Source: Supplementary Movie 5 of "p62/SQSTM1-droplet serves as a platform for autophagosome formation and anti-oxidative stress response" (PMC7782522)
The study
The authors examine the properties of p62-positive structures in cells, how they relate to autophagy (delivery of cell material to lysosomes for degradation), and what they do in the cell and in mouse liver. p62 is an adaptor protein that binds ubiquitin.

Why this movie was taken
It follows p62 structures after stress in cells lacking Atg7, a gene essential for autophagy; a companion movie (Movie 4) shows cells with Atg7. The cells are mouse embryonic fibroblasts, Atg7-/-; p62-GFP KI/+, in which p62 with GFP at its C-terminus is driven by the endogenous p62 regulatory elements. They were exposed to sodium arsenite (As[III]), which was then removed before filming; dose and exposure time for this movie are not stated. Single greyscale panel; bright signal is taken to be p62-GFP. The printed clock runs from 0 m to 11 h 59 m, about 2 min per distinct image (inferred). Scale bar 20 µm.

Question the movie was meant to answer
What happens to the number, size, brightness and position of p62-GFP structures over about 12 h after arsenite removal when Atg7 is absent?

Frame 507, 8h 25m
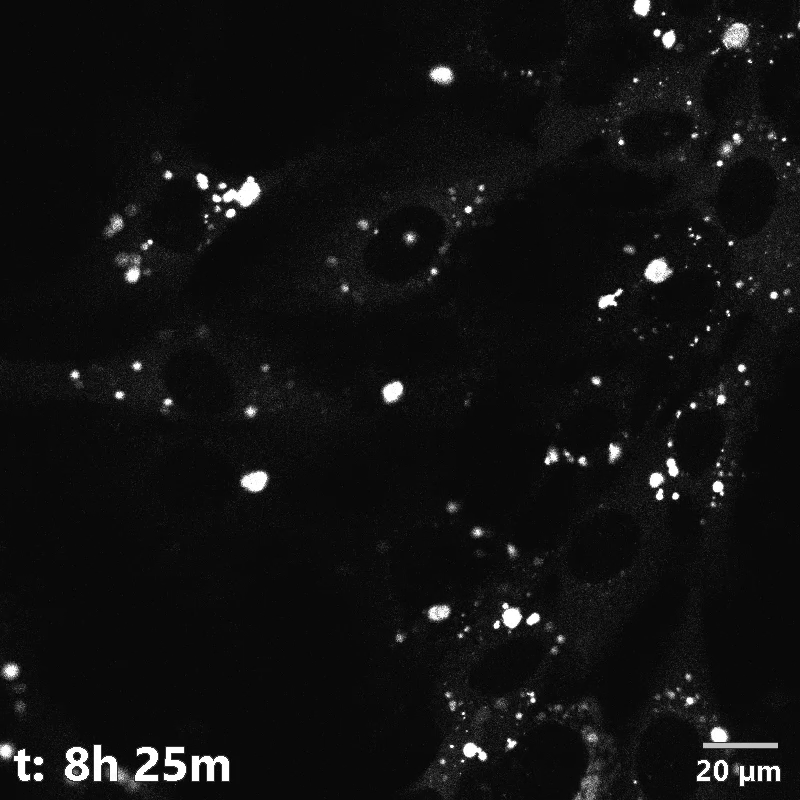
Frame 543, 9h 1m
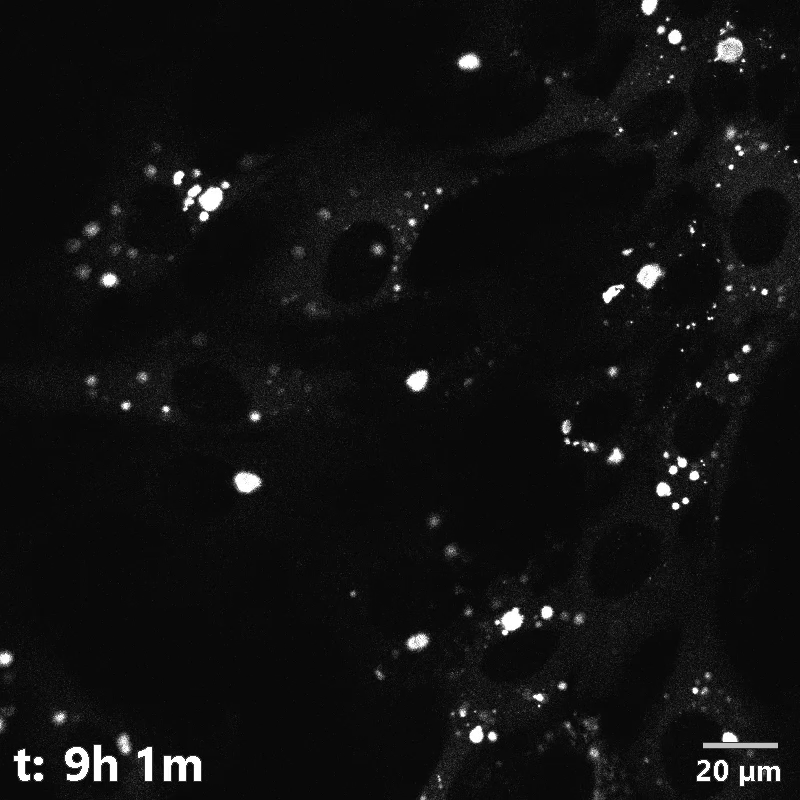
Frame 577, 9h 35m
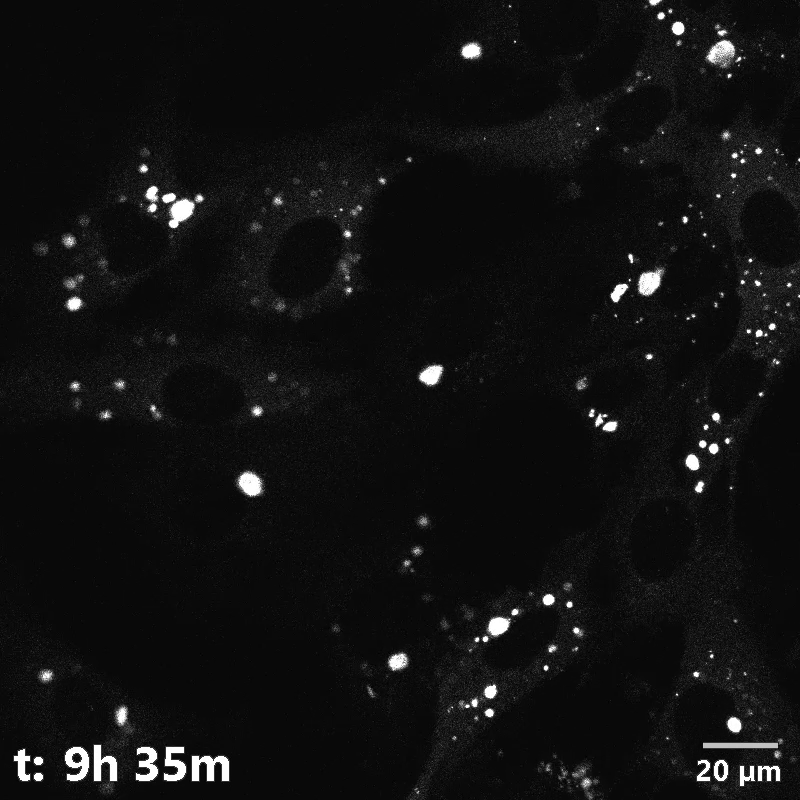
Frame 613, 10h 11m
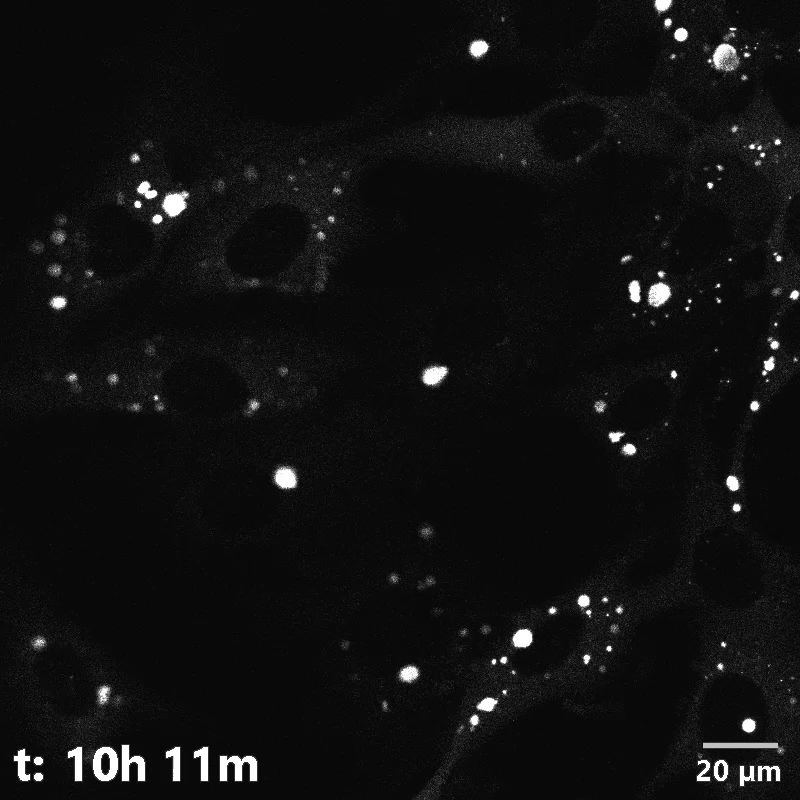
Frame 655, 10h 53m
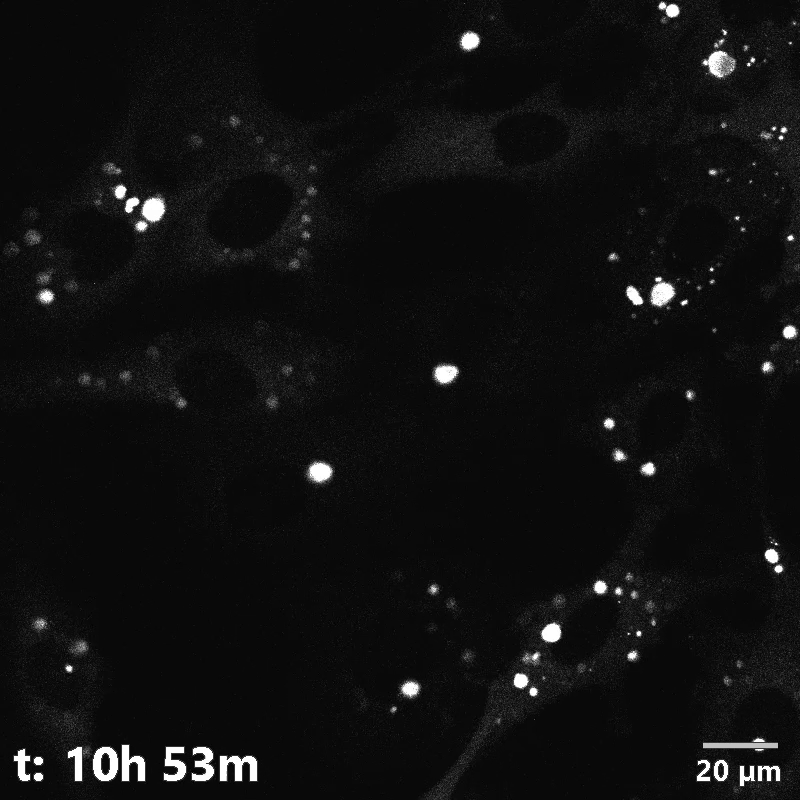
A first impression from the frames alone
An Atg7-deficient cell ends with conspicuous diffuse p62 but almost no visible bodies. Seen: around 8h25m–9h this cell's nucleus appears bordered by small bright bodies. As it spreads and moves from about 9h35m its diffuse cytoplasmic signal becomes among the strongest in the field, while by about 10h53m almost no bodies are visible. Its nuclear outline stays clear, so the cell remains in view. Inference: bodies may have dissolved into the dilute pool as stress eased, been left in a trailing region, or belonged to an overlapping neighbour. Dissolution would be an Atg7-independent way out, which matters for the movie's question.

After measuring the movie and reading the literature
One autophagy-deficient cell loses its p62 bodies
In one of about 11 cells lacking the autophagy gene Atg7, all visible p62 bodies are gone by the end; two of four bodies followed in it shrank where they sat until they faded, and the diffuse p62 did not become more concentrated.

Two tests that this claim needs cannot be run here: a z-stack, and blocking the proteasome, p97 or lysosome. The test that could be run for release into the cytoplasm, a rise in diffuse signal, came out negative.

The source paper says that without Atg7, p62 bodies remain after arsenite washout and grow by fusion. In about 10 of about 11 cells told apart by eye at 11 h 45 min, at least one body is still present. One cell has none.

That cell leaves the right-hand sheet, spreads left, and is followed by its dark nucleus. At about 8-8.5 h it carries about nine bodies. From about 10 h 17 min the count is zero, and stays zero to the end. Four bodies were followed. Two stayed beside the nucleus and shrank until they faded, one from 36 to 6 pixels in half-maximum area, the other from 30 to 7. The other two moved into an upper lobe overlapping another cell and were lost there. Large bodies elsewhere kept constant flux, so bleaching or display scaling is not enough.

Partial shrinkage is not special to this cell. Of 39 bodies followed in the field, 14 lost more than 30%, 13 of them outside it; its right body lost most. A neighbour's bodies fell too. What stands out is complete loss.

Focus is the serious rival. Bodies in two other cells dimmed at about 9.8-11 h and came back. In this cell the spots were mostly still narrow while they declined, and nothing came back when the others did. But the last remnants look wide and dim, and sharpness dips at times on few spots.

The diffuse half of the observation fails. Mean diffuse signal above background was 11.0 at about 8 h, 11.2 at 10 h 53 min and 9.9 at the end, while the cell's area grew. It looks bright because no bodies compete. The lost body signal is small beside the diffuse total, so release is neither shown nor excluded.

I conclude that in-plane shrinkage is the more likely main cause of the loss in this single cell (about 0.55). Fate of the p62 and mechanism are untested. The movie with Atg7 shows field-wide loss and cannot test this. The knockout blot shows no fall of p62, which fits either release or a rare cell. The nearest paper, on the same cells, says most large aggregates persist, yet Ser351 phosphorylation falls without Atg7; a link is inference. What is new is one cell followed to complete loss.

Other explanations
1. Bodies out of the focal plane as the cell flattens: 0.22 as main cause. For: bodies in C dim to max LoG 53-74 (f593-645) and recover to 141 by f697; E 41 to 121, so height matters; remnants in A look wide after f605. Against: main decline happened while spots were sharp and A did not recover. 
2. Left behind, carried into the upper lobe, or owned by an overlapping neighbour: 0.18 as main cause; possible for 2 of 4 followed bodies (from 684,95 and 632,91). Against: the two perinuclear bodies stayed with the nucleus until they faded. 
3. Fusion into one large body: under 0.03; no large body is in A at the end. 
4. Bleaching or display scaling: 0.02; diffuse is steady and large bodies keep flux, though clipping distorts body flux. 
5. Thickness for the diffuse appearance: mean diffuse is flat, so contrast with absent bodies and spreading is enough. 
6. Residual autophagy in this cell: under 0.05; not testable by film, and the blot shows almost no LC3-II in the knockout line.

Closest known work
Nearest: PMC4712822 (opened). Same knock-in and Atg7-/- MEFs, same arsenite washout and time-lapse. It says number and size do not decrease in Atg7-/- and 'most large' aggregates remained at 12 h, which leaves room for exceptions and small bodies. It also reports that Ser351 phosphorylation falls after washout even in Atg7-/- cells, and suggests that division dilutes aggregates. Left as new: one cell followed to complete loss, without division, with two bodies shrinking in place. 
PMC7782522 (source, opened): same movie; reports persistence and growth by fusion. 
PMC3024426 (opened): transient ubiquitin aggregates in immune cells, proteasome-assisted disassembly discussed; autophagy not removed in the passages read. 
PMC12084362 (opened): a subclass of p62 bodies that depends on proteasome activity and not on ATG5 or Beclin 1; interferon, no washout loss. 
PMC10350833 (opened): ULK1 phosphorylation of p62 bodies; no such loss in the passages read. 
PMC10861449 (abstract only, not opened): a drug that disaggregates p62 structures.

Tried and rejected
A rise of diffuse p62 was measured and rejected. Cell D was examined as a second example and not counted. That only A's bodies shrink was rejected: 13 bodies outside A also lost more than 30%, though some of that may be defocus, and B's bodies also fell. A regional sharpness index showed no field-wide loss of focus, but cells differ in height. The first large script returned nothing and was replaced by a check. Guided track b4 jumped to a large body near (676,25) and b3 was lost in the upper lobe; neither counts as shrinkage. The nucleus tracker sits off centre by up to about 20 px, so absence was also checked in whole-cell boxes. Scale-bar detection failed (0 px), so sizes are in pixels. Whole-cell masks use hand boxes and a threshold, so area and integrated diffuse are approximate and may include neighbours.

